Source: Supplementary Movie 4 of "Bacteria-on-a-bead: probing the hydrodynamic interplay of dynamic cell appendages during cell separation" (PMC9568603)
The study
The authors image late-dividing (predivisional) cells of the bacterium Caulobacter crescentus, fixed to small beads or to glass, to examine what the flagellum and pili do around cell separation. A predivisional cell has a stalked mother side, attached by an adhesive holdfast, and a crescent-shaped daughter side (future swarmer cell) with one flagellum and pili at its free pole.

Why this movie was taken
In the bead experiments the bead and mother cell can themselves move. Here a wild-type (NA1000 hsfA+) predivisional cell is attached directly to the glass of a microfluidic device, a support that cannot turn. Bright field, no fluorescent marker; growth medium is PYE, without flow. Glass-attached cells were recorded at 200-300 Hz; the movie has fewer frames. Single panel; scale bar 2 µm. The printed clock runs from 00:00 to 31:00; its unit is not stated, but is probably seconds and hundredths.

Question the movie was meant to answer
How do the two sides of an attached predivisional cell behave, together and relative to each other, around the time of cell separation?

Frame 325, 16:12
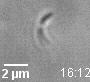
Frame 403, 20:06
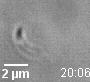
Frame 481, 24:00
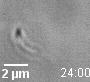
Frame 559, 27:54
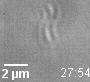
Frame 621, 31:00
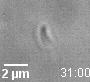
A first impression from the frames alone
The resting cell is not static: the daughter slowly turns end-on. Seen: during the long rest the daughter's dark rod shortens gradually into a compact spot (rod at 17:42, shorter at 20:24, spot-like by 24:00-26:36). Meanwhile the mother's bright-centred fringe becomes clearer and longer, although the brief excursion at 22:36-22:48 interrupts the stay. Inference: the pair rolls or tilts slowly and progressively, returning to a similar tilt after disturbance. Candidates are viscoelastic creep of the holdfast or stalk under steady flagellar thrust or torque, gradual bending of the joint, or pili drawing the daughter's free pole to the glass. The last would be especially interesting, because the daughter would be touching the surface before birth. Slow focus drift would blur both halves but would not easily shorten only the daughter.

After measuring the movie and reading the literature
Dividing cell slowly tips daughter half end-on
In one glass-attached dividing bacterium that seems to rest for about nine seconds before its halves separate, the image of the daughter half slowly shortens by about a quarter, probably because that half is tipping out of the image plane.

The tests that would settle the cause could not be run: there is no focus calibration, no stuck reference object, and only one cell in one movie. What follows is an observation on that cell.

A predivisional Caulobacter cell glued to glass swings to one side when its flagellum turns, and late in this movie it stays there. During this stay the daughter's image shortens from 0.82 to about 0.61 µm (frames 341-533). The fall is seen at five other thresholds and within two narrow windows of position (rho -0.80 and -0.88, n = 32 and 33), so it is not only sideways drift. The spot becomes darker rather than paler, and two of three frames of a brief excursion look as much like early frames as like their neighbours. Tipping out of the image plane is therefore likelier than focus drift, but it is inferred.

Fig. 3a's position trace matches frames 135-234 at 0.05 s per frame (r = 0.964), so the rest lasts about 9 s, while swings take a fraction of a second.

The one excursion in the rest did not reset the length: 0.64 µm before and after. Across four excursions in the movie, none restored a longer daughter by more than 0.02 µm. This suggests something slow, such as yielding of holdfast, stalk or joint. Several measurements weaken that reading. No creep curve is resolved before the excursion (time constant 317 ± 521 frames), the image angle follows sideways position as well as time, and before the rest length follows position more than time. The mother's clearer fringe mostly disappears after position control (0.14), and her core brightness did not rise. A slowly changing flagellar force remains nearly as good an explanation.

Pili pulling the pole to the glass would have a suitable time scale, but the authors saw almost no pilus binding in this setting, and in earlier work pili straightened predivisional cells, with tilt changing only after separation. Whether the pole points to or away from the glass cannot be told.

The paper reports the bending and shows a foreshortened pose in Fig. 3a, but its trace ends before the rest and height was not tracked. What is left as new is a single example of slow foreshortening during a held bend. A gradual yielding of the joint would contradict the paper's statement of no septum deformation at first; it is not excluded and not shown. The other three movies cannot test it.

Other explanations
1. Slowly changing flagellar force or direction, with the cell following its elastic balance (about 0.30). FOR: image angle follows lateral position (rho -0.83); no creep curve resolved. AGAINST: length falls even within narrow position windows.
2. Gradual softening or bending specifically at the division joint (about 0.15; a special form of yielding, counted separately from yielding of holdfast or stalk). FOR: daughter trend outlasts position control while the mother's largely does not; posture changes from frame 535, before the late stage. AGAINST: paper states no septum deformation in the first stage; joint angle was not measured.
3. Pili pulling the free pole (about 0.08). FOR: pilus cycles last 12.9 ± 11.4 s and Fig. 4b shows slow ramps of 8-13 s, a similar time scale; pili are active 2-3 min before separation. AGAINST: authors saw almost no pilus binding in this setting; pole swings off and comes back to the same length in a few frames; in earlier work pili straightened the crescent, and tilt changed only after separation.
4. Focus drift or segmentation artefact (about 0.12). FOR: no focus reference; background correlation 0.999 only excludes lateral shift. AGAINST: five thresholds agree, excursion frames mostly match early ones, spot darkens.

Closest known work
Nearest opened: PMC9568603 (source): same cell, flagellum-driven bending, then rotation; it does not describe the rest or the slow shortening. PMC6581867 (passages opened): tilt angle from projected outline, and pilus-driven stretching of predivisional C. crescentus; under flow, tilt changed only after separation, and before it the crescent straightened, whereas here without flow the daughter foreshortens before separation.
What is left as new: one example of slow foreshortening of the daughter during a held bend, unchanged after one quick excursion.
Abstracts seen only: PMC7568532 (rosettes rolling by flagella), PMC3689610 (holdfast spreading). Searches 23, 24, 25, 30, 31, 32 gave no title or abstract reporting it; search 25 returned nothing relevant, so absence from print is weakly tested.

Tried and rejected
- Saturating creep: dropped as a result; time constant 317 ± 521 frames before the excursion.
- A trend already present before the rest: dropped; there length follows position more than time.
- Image angle as independent support for tilt: dropped; it follows lateral position.
- Mother fringe as support: weak (0.14 after position control; core brightness rho -0.44).
- Background as focus reference: only excludes lateral shift.
- Fast length wobble v x,y: no link (rho 0.05, 0.14).
- Other movies as repeats: bead assays.
- Length converted to tilt angle: not done, as dark length depends on threshold and blur.
- Figure match first failed on a syntax error, rerun. Segmentation unreliable after about frame 545, not used.

